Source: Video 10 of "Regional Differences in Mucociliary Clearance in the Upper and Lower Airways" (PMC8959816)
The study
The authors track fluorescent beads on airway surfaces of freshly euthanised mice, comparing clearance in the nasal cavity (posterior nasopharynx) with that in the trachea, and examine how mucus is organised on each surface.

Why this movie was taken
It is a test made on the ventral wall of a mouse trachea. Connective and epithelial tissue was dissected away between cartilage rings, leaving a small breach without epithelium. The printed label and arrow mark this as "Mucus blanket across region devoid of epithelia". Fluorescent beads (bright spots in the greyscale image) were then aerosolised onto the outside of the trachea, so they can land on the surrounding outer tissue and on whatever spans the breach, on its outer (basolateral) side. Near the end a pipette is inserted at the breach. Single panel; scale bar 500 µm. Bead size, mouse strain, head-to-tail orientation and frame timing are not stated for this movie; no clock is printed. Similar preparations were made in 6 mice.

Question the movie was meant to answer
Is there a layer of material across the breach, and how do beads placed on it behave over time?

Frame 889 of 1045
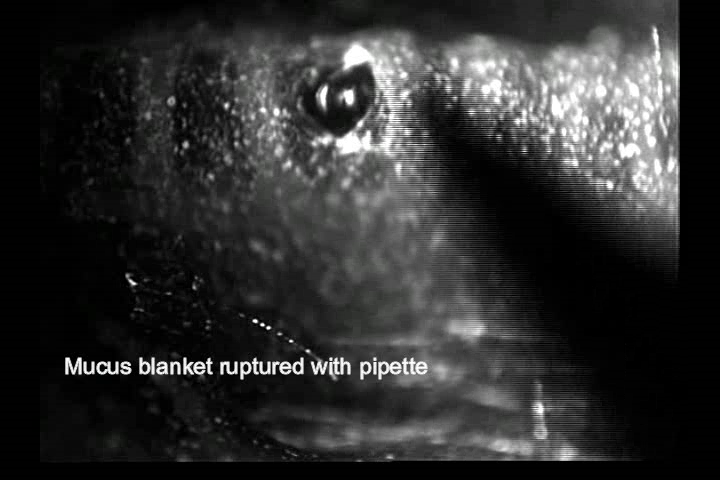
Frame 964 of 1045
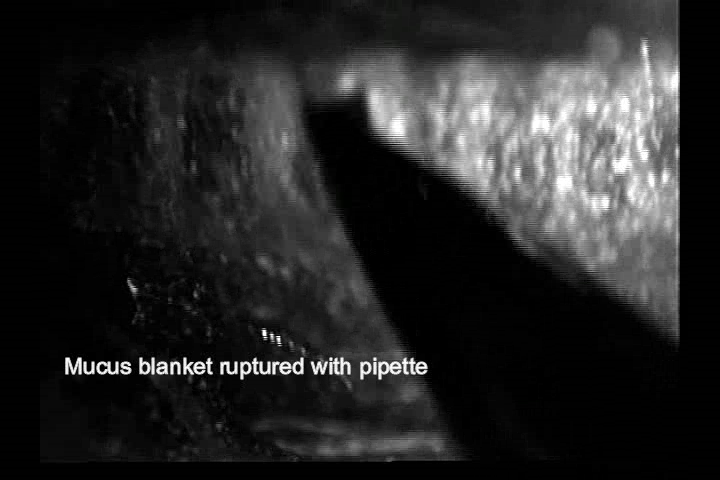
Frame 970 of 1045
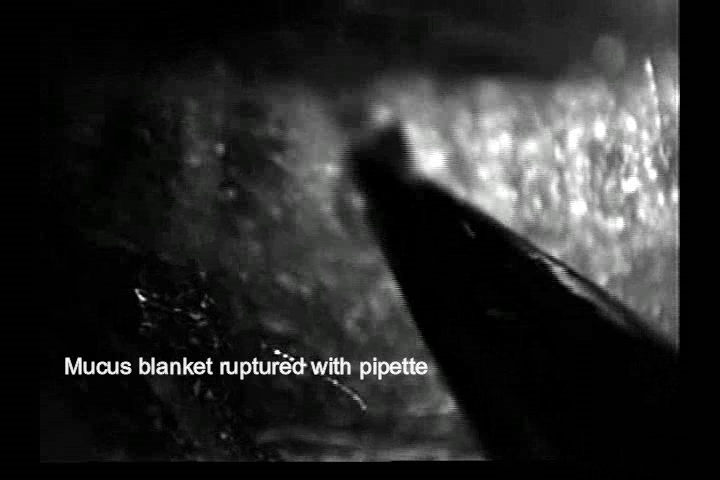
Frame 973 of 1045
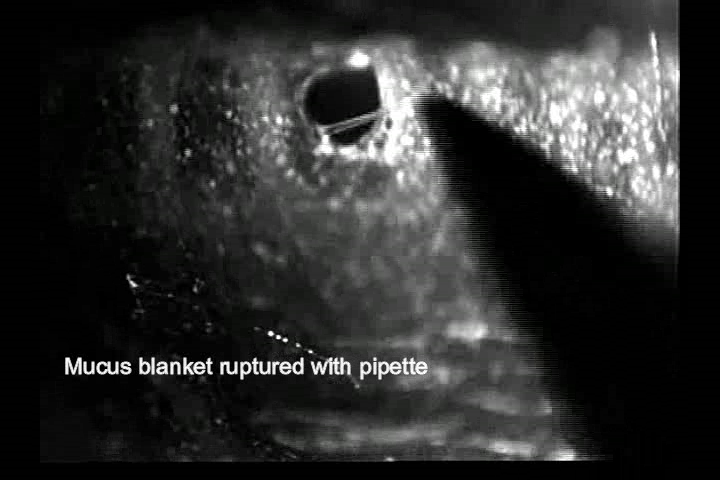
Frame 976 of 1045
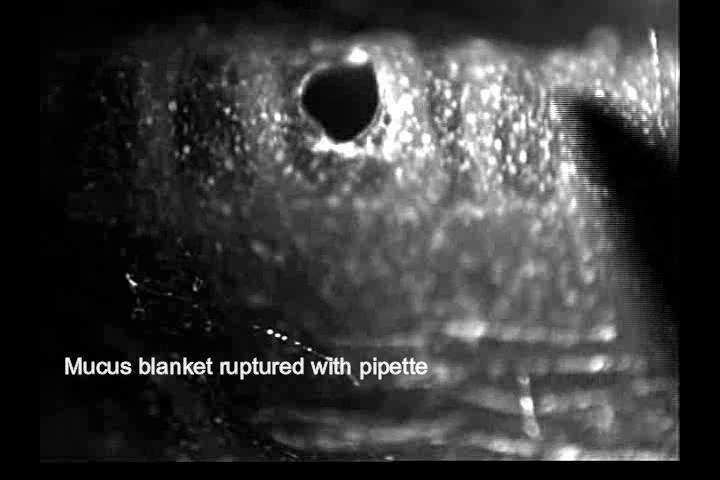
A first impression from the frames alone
A thick-edged tear recoils over several frames and then stalls, too slowly for a thin watery film. Seen (notes and frames around the rupture): the film bends at contact, an oval hole with a thick bright edge is open by frame 935, the edge retreats about 100 µm in four frames, and it stops short of the rim. Established: a punctured micrometre-scale film of low-viscosity liquid retracts at metres per second and would clear a gap of this width in well under a millisecond. Inference: unless the recording was exceptionally fast, viscosity, elasticity or internal strands must have slowed and stopped the edge. This is a stronger argument against a buffer film than the mere presence of a hole. Frame timing is unknown and the pipette may have held part of the sheet.

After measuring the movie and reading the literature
Pipette drags torn film; a strand briefly survives
In the one tear filmed in a mouse windpipe, part of the torn film's edge followed the pipette instead of springing back freely, but a strand of film bridged the hole for a moment after the pipette had left, which plain watery liquid should not do.

The tests that would settle this, a film of bead suspension alone, a reductant-treated film, film thickness and a known frame rate, cannot be run here. What follows rests on one tear in one movie.

The tear looks much as the first reader described. Frame 933 is blurred, and by 935 an oval hole with a bright edge is open. Tracked against beads on the surrounding tissue, the left edge moves 53-95 µm in four frames and stalls with about 75 µm of film left before the rim.

Calling it a recoil is not secure, because the pipette is moving too. It advances as the edge retreats and slows as the edge slows. When it withdraws, the upper and middle parts of the edge come back and film covers the upper breach again; those two rows correlate with the shaft at about 0.85. Against this, the lowest row measured stays at 316-317 px while the pipette leaves, with a correlation near 0.15 (values). So the pipette moved much of the edge, while the lower edge may be stalled or pinned. The series are short and partly defocused. The edge's speed cannot be used to read the film's viscosity.

The claim that the film is not simply water has different support. At 973 and 975 a band roughly 310 µm long and 50 µm thick spans the breach with the pipette tip clear of it. The video is interlaced, and two file frames last about 0.1-0.2 s, or at least 0.067 s if the source ran at 60 fields per second. By established physics a water thread of that size breaks in under a millisecond. High viscosity, elasticity or a solid fibre is inferred. Yet the strand is seen in only two kept frames and is gone by 976, so its last collapse is quick.

Composition is untested. Mucus gel is the simplest reading, but residual tissue or clotted plasma would also make strands, and the authors say tracheal mucus never came away with forceps or as strings. The film also looked smoother and wetter after the cut at 749/751. In Video 8 the nasopharyngeal blanket disappeared within about four file frames without a stalled edge, so stalling is not a general mark of mucus.

The paper reports the rupture and calls the layer visco-elastic, without describing the tear. Elastic airway mucus strands (PMC9060506) and slow retraction of viscous films (PMC9648340) are known. This is a modest new instance of known behaviour.

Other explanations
1. Free recoil slowed and stopped by viscosity or elasticity, as the first reader wrote (~15%). For: steps of 10, 4, 1 px at y=100 decelerate, and the lower edge (y=120) stays put at 316 px while the pipette leaves. Against: the pipette decelerates at the same time, and the middle and upper edge re-advance.
2. Residual tissue: basement membrane, connective fibres or clotted plasma (~20%). For: strand and scalloped rim; the paper says tracheal mucus could never be removed with forceps or seen as strings on filter strips. Against: smooth, reflective film before contact that collapses wholly into the rim by 976-977.
3. Low-viscosity bead suspension or humidifier water held as a capillary bridge or rim fillet (~12%). For: film looks smooth and wet after the cut at 749/751 but bead-laden and wrinkled at 747; opened preparations were humidified; a fillet could give the crescent and the pinned lower edge. Against: does not explain an unsupported strand at 973 and 975.
4. Imaging artefact (<3%). Combing blurs 933, 937, 951, but hole, edge and strand show in low-comb frames 935, 939, 953 and the edge was tracked against tissue beads.

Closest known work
Nearest: PMC8959816 (opened), same event, ruptured by pipette and called visco-elastic; left as new is only the tear's behaviour, chiefly the short-lived strand. PMC9648340 (opened, passages): punctured films of complex fluids, with Taylor-Culick and viscous retraction laws and 1.7-3.1 m/s for a ~50 µm film; no mucus and no tool holding the edge. PMC9060506 (opened, passages): elastic gland mucus strands recoil in cystic fibrosis pigs and are broken by a reductant; different species, source and scale. PMC8620232 (opened, passages): mucus threads under 2 µm from goblet cells in pigs; no film tearing. PMC5596833 and PMC5544714 (abstract only): mucin bundles in piglet trachea; stiffness and adhesion of intestinal mucus blankets. Fakih et al. 2020 (not opened; cited by the source): murine tracheal mucus as clouds without a blanket.

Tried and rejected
Speed clock from Videos 8 and 9: image shifts near zero, and the Video 9 kymograph gave no usable rate. Separating fields gave no finer edge timing because compression mixes them. Video 8 is only a loose comparison: unknown timing, spontaneous rupture, and the signal step at 543 is the label change. A wholly free recoil was rejected because two of three edge rows reverse; a wholly pipette-driven edge was also not accepted because the third does not.

